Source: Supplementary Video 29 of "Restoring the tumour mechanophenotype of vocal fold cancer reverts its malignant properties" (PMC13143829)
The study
The authors compare patient-derived vocal fold cancer cell lines from an early, mobile-stage tumour (T1, UT-SCC-11) and an advanced, immobile-stage tumour (T3, UT-SCC-103) with non-cancerous human keratinocytes (HaCaT). They examine cell adhesion, movement and responses to mechanical stimulation, and use blocking antibodies to test the role of laminin-binding integrins.

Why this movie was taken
It is the control-antibody condition for T3 cells in a set of monolayer movies; companion movies use antibodies that block integrins α3, α6, α3 plus α6, or β1. T3 cells form a monolayer on plastic coated with collagen and fibronectin, in medium with control IgG (10 µg/ml). It is a single greyscale, label-free view with no fluorescent marker, taken on an Incucyte S3 at ×20, one image every 10 min. The caption says 24 h; the printed clock runs from 0 to 22 h 40 min. No scale bar is shown. Such movies were analysed by particle image velocimetry, which measures local cell velocities.

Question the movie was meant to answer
How do T3 cells in a monolayer move over about a day, how fast, how coordinated are they with their neighbours, and does this change with time?

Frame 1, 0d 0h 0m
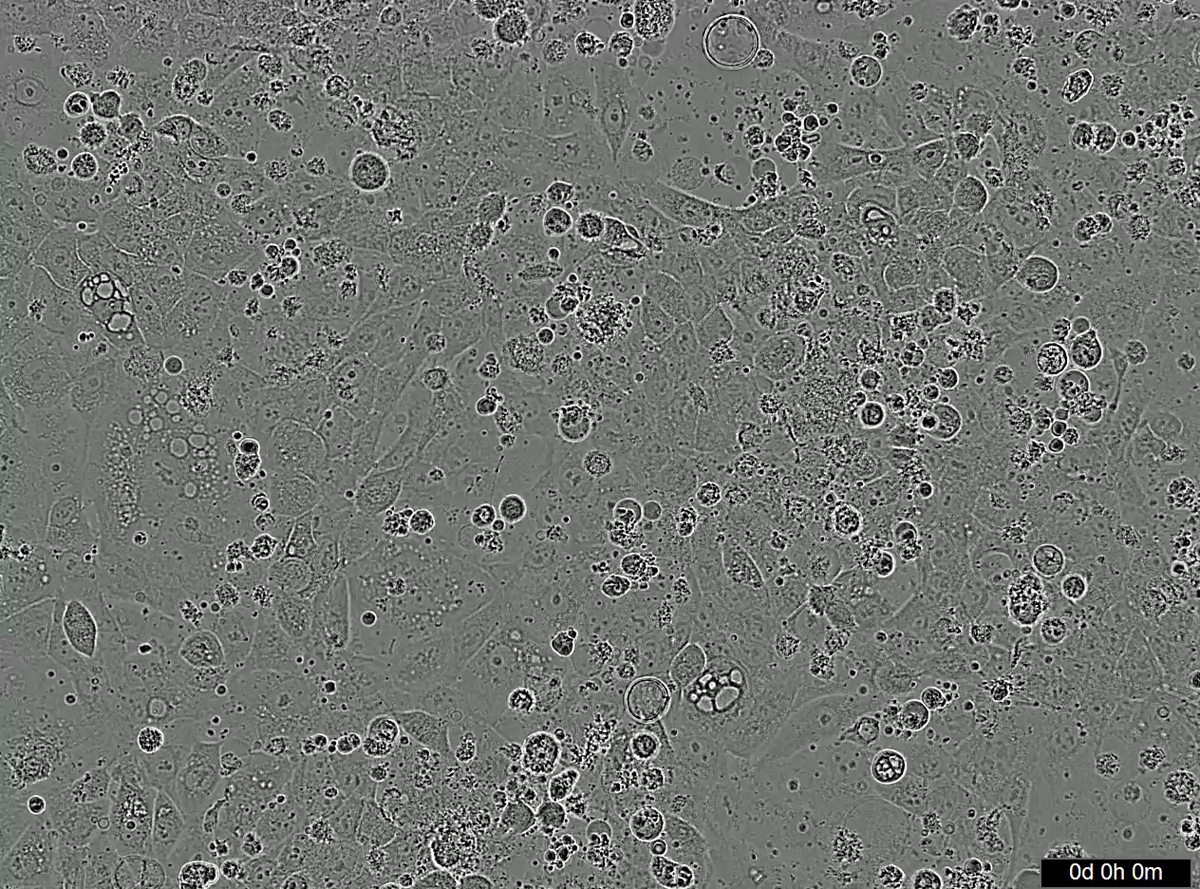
These T3 carcinoma cells, derived from an advanced squamous tumour, have formed a nearly continuous epithelial sheet, so any cell that moves must push, pull or slide past its neighbours. Cells in such sheets normally move by extending actin-driven lamellipodia, gripping the matrix through integrins and contracting with actomyosin, while cadherin junctions pass force between them. The plastic supplies collagen and fibronectin, but keratinocyte-type cells also commonly secrete laminin, the ligand for α3β1 and α6-containing integrins. Control IgG should leave those receptors free, so this movie sets the baseline speed and coordination for the blocking antibodies.

The sheet is strikingly uneven. Thin, widely spread cells, some with granules or large vacuoles around the nucleus, lie beside compact polygonal cells and a few spindle-shaped ones. Many borders are faint because label-free contrast comes from refractive index and flat cells bend little light, so some smooth areas could be thin lamellae or bare substrate. Numerous round, refractile bodies and granular clusters are scattered over the layer; most are probably dead or detached cells and fragments, though some smooth spheres could be mitotic cells. The crowding suggests little free space, but one frame cannot show whether the sheet is jammed or flowing.

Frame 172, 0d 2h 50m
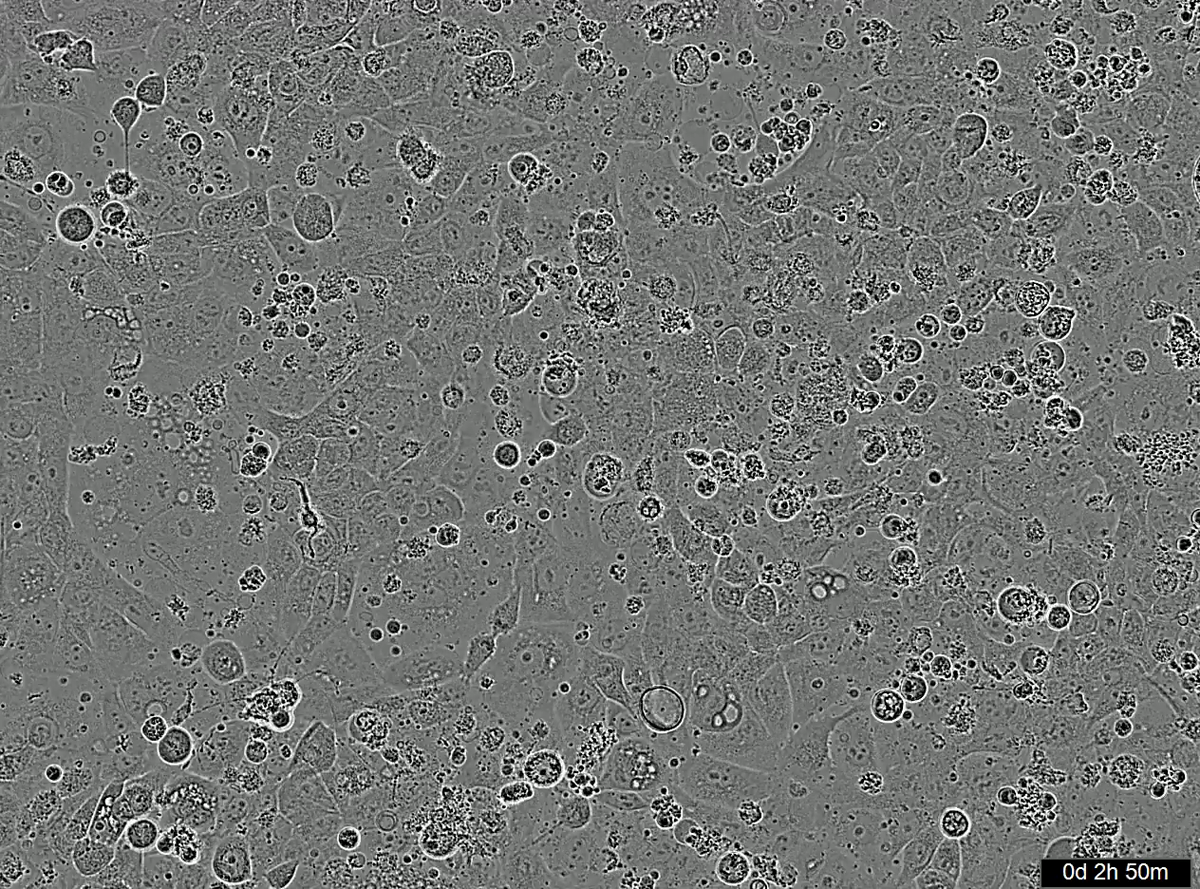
The T3 sheet is not jammed: its compact cells are exchanging neighbours, while the broad, flat cells stay nearly in place. On the side dense with debris, polygonal and teardrop-shaped cells come and go between refractile clusters, with changes of about a cell width in half an hour. Nearby, a large vesicular sphere barely shifts, as does the vacuolated giant near the lower edge. This argues against a whole-field drift and fits patchy, weakly coordinated motion, in which neighbouring patches move at about a third of a compact-cell width per hour in different directions. Compact cells probably grip by small, fast-turning adhesions, whereas spread cells hold many anchors; some may also be crawling over flat neighbours.

Cells also change shape quickly, and some divide. In the lower left corner several cells draw in between 1h00 and 1h20: a teardrop is waisted at 1h10 and two adjoining bodies at 1h20, best explained by cytokinesis, and a round neighbour becomes two ragged bodies by 1h40, from division with surface blebbing or from death. Elsewhere the large vacuoles of flat cells shrink gradually while outlines persist and, in one, the nucleus stays visible, which fits draining or remodelling better than death.

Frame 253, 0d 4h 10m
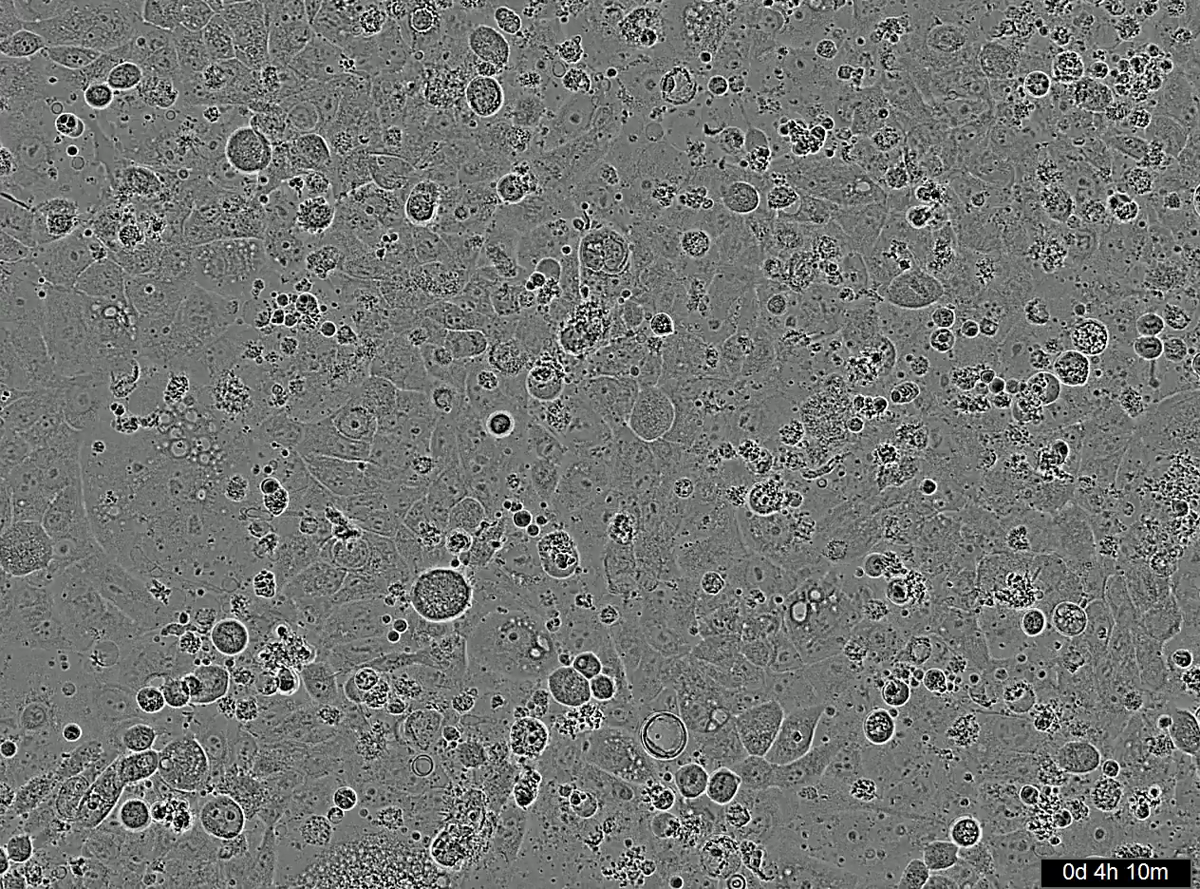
Individual T3 cells are giving up their grip and rounding while the sheet around them stays largely intact. Beside a broad cell with a prominent nucleus in the lower middle, a flat, barely visible cell gathers into a granular patch by 3h30. It draws in to a dense polygon with trailing tethers by 3h40, and is a large smooth sphere by 4h10. A cell near the upper left goes from a stalked triangle to a sphere over a similar period.

This likely reflects focal adhesion disassembly with cortical actomyosin tension, the tethers being retraction fibres left at old adhesion sites. The smooth, unblebbed outline favours mitotic rounding, but no daughters are visible, so detachment or early death remains possible. So the earlier idea that spread cells are held by many anchors needs qualifying: some release within about 40 minutes.

Near the vacuolated giant, spiky, tailed cells broaden into polygons by 4h10, so local shape change continues without obvious sheet-wide flow. Such contractions would add local velocity that is not migration.

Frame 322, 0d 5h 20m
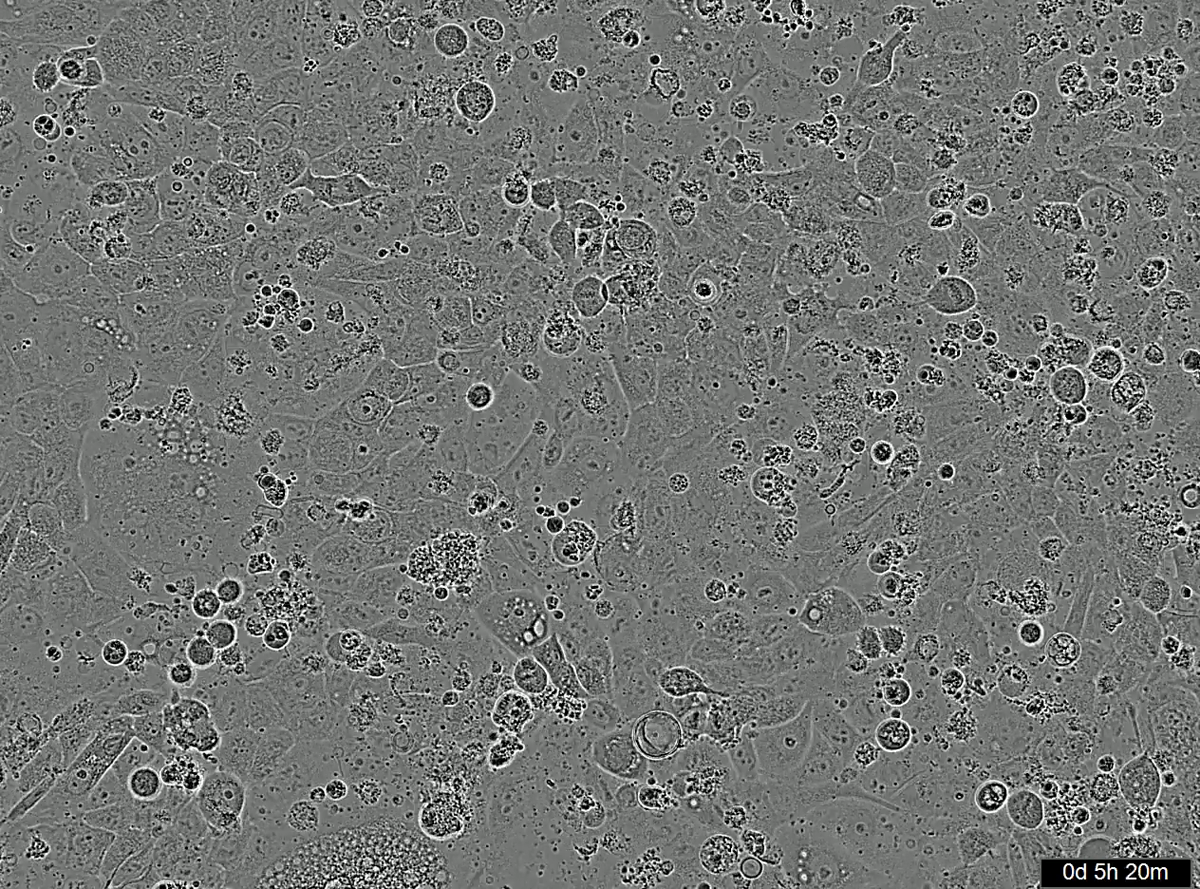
Division and break-up are both remodelling this T3 sheet, and they begin from the same rounded state. The large sphere beside the broad, vacuolated cell in the lower middle stays smooth until 4h50, is two lobes covered in blebs by 5h00, and is two abutting granular masses by 5h20. The split into two parts after at least 40 quiet minutes fits a mitotic cell that failed violently during cleavage, while plain apoptosis, with actomyosin tearing the cortex into blebs, could look similar without a chromosome or caspase marker.

To its lower left, two stacked smooth spheres probably divide. The upper becomes a pair by 4h50 and the lower by 5h00, leaving four similar, smaller spheres that have not yet respread. Fragmentation would more likely give unequal, ragged pieces.

Meanwhile the vacuolated broad cell holds its place while compact cells nearby rearrange. Around the broken cell, the spread neighbours make no obvious inward surge, so these events remain local disturbances rather than starting collective flow.

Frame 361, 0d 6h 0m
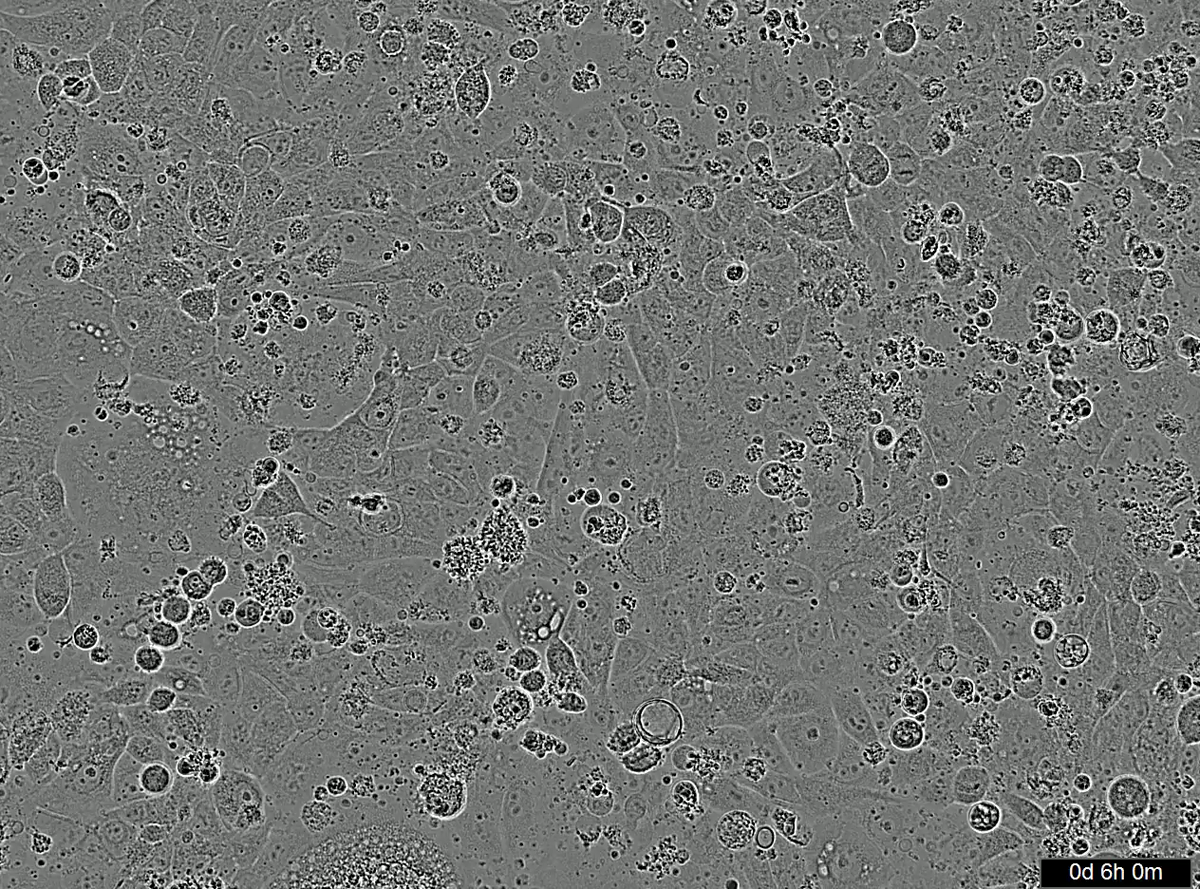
The T3 cells are still rounding, dividing and regripping, and one patch of sheet now seems to shift as a unit. Beside the vacuolated broad cell in the lower middle, a smooth rounded cell pinches by 5h30 and is two smaller spheres by 5h40, best explained by cytokinesis. Above it, the large cell that burst into blebs has separated into two round granular clusters of similar size by 5h30–5h40, which supports an attempted division; neither half flattens by 6h00, so both may be dying.

Other cells recover. In the lower left a lobed clump separates into several cells that flatten by 6h00, and a smooth sphere near mid-field becomes a flatter oval, probably by rebuilding integrin adhesions. The earlier four presumed daughter cells stay round and become rough-surfaced, so blebbing here need not mean immediate death.

The flat giant at the left and the chain of spheres beside it shift the same way, by up to about half a compact-cell width, while the vacuolated broad cell edges oppositely. The earlier view that broad cells stay nearly in place is therefore too strong. Rounded cells may be riding passively on this patch, adding apparent coordination to velocity maps.

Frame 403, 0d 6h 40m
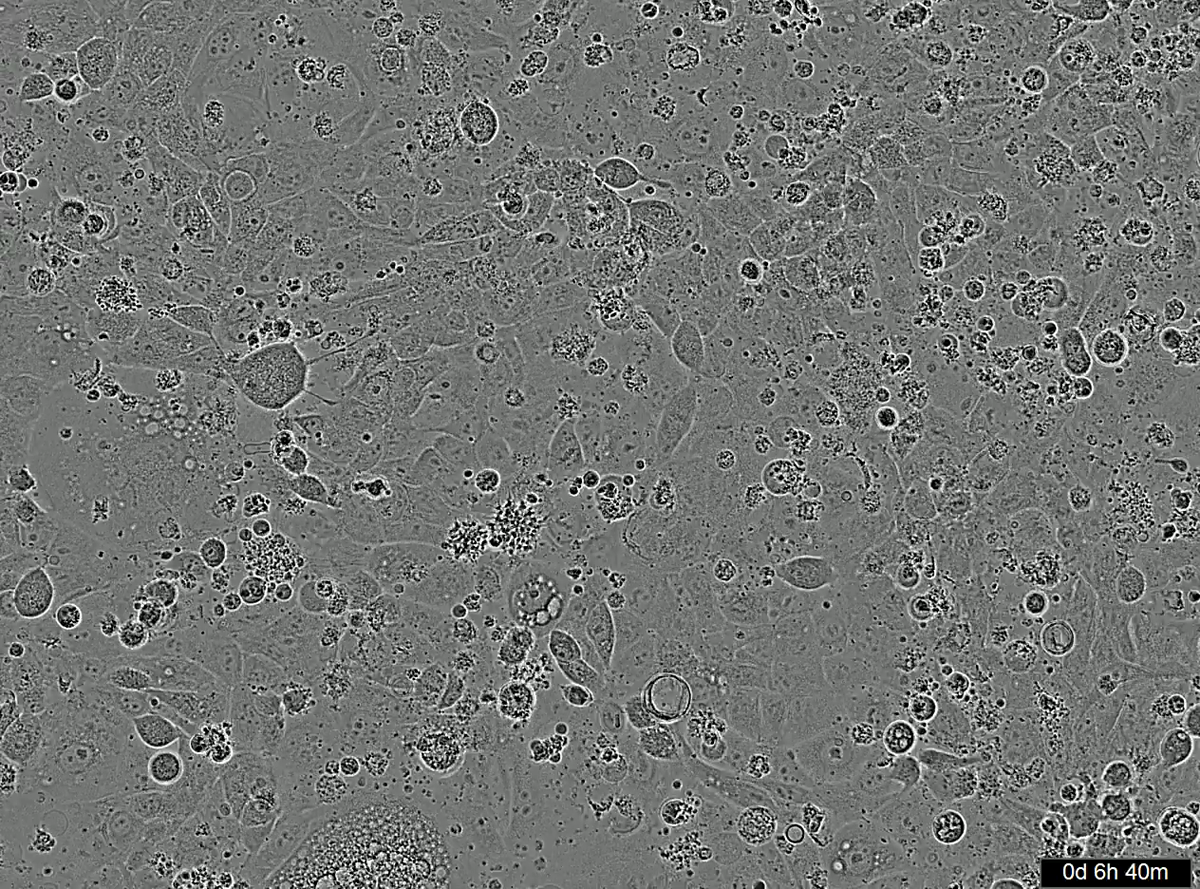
A very broad T3 cell beside the flat vacuolated giant abruptly loses its spread shape, showing again that large adhesion area does not guarantee stable anchorage. What looked like a thin, debris-covered sheet at 6h10 is a dense granular body with concave edges and tethers by 6h20. It becomes polygonal by 6h30 and rounder, with fewer, thinner tethers, by 6h40. The arcs suggest actomyosin pulling the cortex between remaining adhesions, which then release in turn. Mitotic entry or early death could start this; neither is resolved yet.

Compact neighbours bordering the vacated area largely hold their positions, so this cell was probably not carrying much of their tension. Nearby, a stalked triangular cell narrows, and by 6h20 a rounded cell and a teardrop lie in its place. Division is possible, but overlapping cells separating fits equally well.

The sphere chain shifts, then breaks up by 6h40, supporting loose attachment. Velocity maps would register the collapse as fast local motion, although it is not migration.

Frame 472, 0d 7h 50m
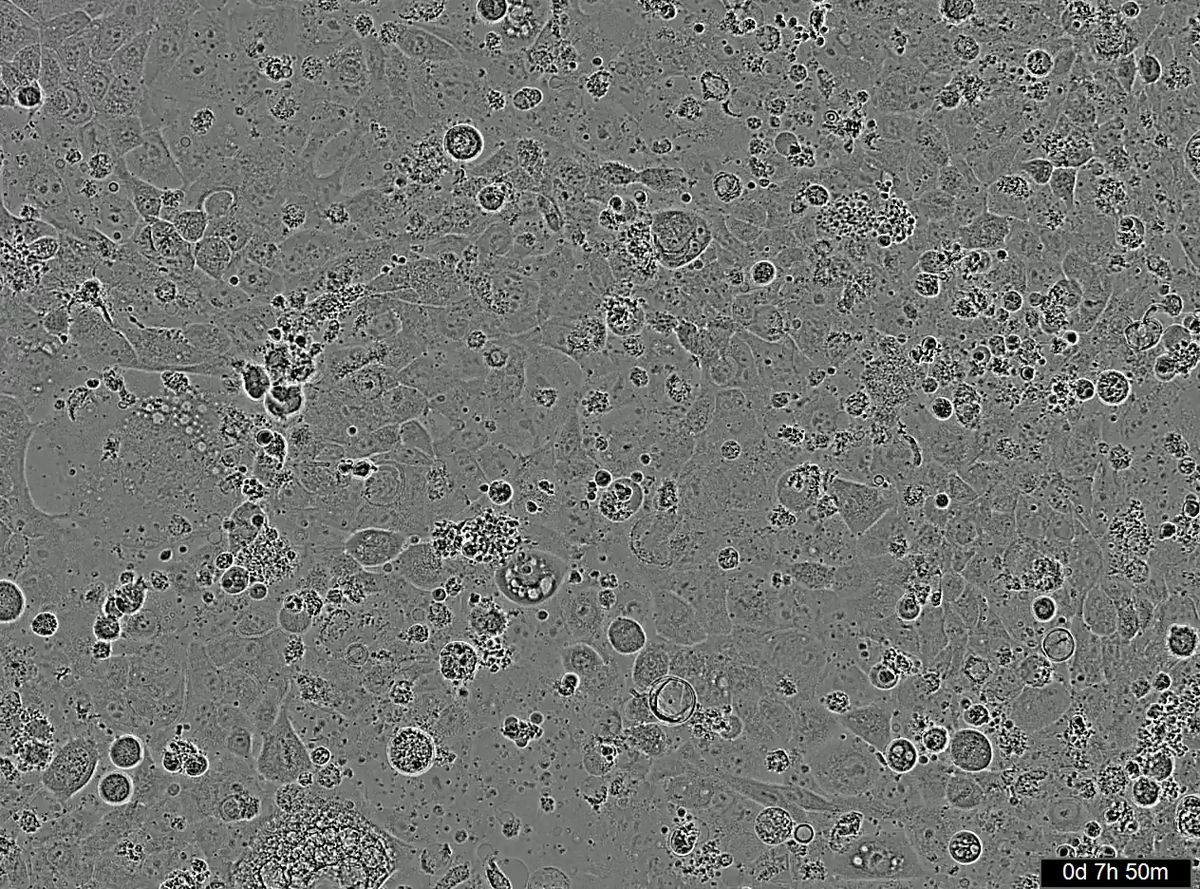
The giant T3 cell that lost its spread shape now splits after about an hour held in a rounded state. It is a single granular body until 7h40, then several dense, similarly sized lobes with some granules by 7h50. A large, perhaps polyploid cell dividing into several parts and apoptotic fragmentation both fit, and respreading of the lobes would be the test.

Other cells divide without leaving the sheet. Near mid-field an elongated cell has two dark bars toward its ends at 6h50, probably separated chromosomes, and is two bodies by 7h00. A spindle-shaped cell to the right of mid-field shortens, becomes bilobed at 7h10, separates into a rough-surfaced pair by 7h20–7h30, and is flatter by 7h50. Retained adhesions would let daughters rejoin the layer quickly, unlike the teardrop at lower left, which rounds by 7h00 and stays round.

The lower-left patch, including the vesicular giant, gradually shifts left together by up to about a compact-cell width, while much of the right side holds or edges the other way. Broad cells can thus be carried by cohesive but regional movement, with rounded cells possibly riding along.

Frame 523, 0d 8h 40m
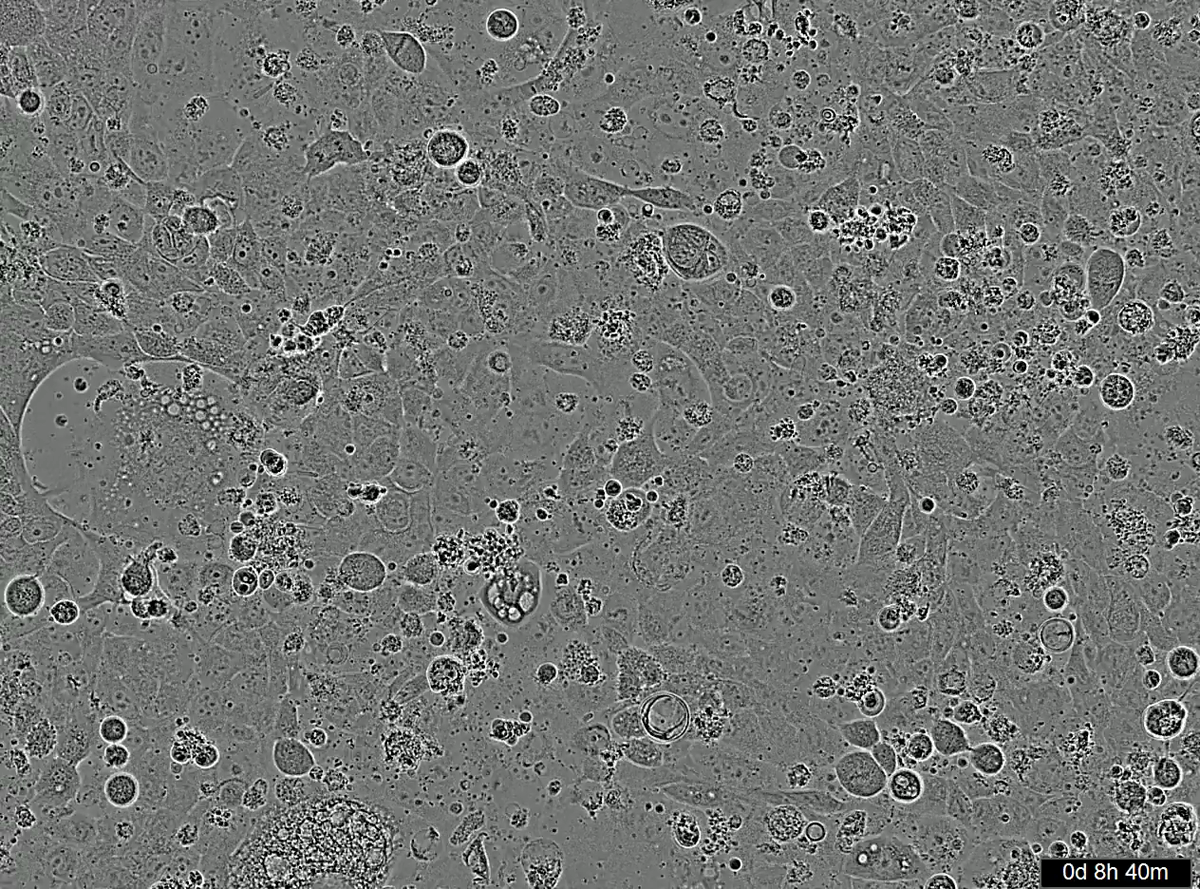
Division is now returning cells to the T3 sheet as well as taking them out of it for a while. In the lower left, an oval cell narrows at 8h00, pinches at 8h10, is two spheres by 8h20, and both are flattening by 8h40. That is best explained by cytokinesis followed by renewed integrin adhesion. A smooth sphere beside it elongates and splits into two smaller bodies just as fast, but these stay round, so their viability is uncertain.

The lobes left by the giant become about four smooth bodies by 8h00 and then mostly flatten into the layer by 8h30–8h40, leaving some debris. Respreading favours a multipolar division of a large cell over apoptosis, though a neighbour spreading beneath them could look similar and some of the lobes may fuse again. By contrast, the large granular sphere lower down breaks open at 8h10 and becomes a ragged heap, so it probably died.

Two other cells round without dividing. The vacuolated giant keeps a smooth arc-shaped border with stretched neighbours, suggesting tension there, while no sheet-wide flow is obvious.

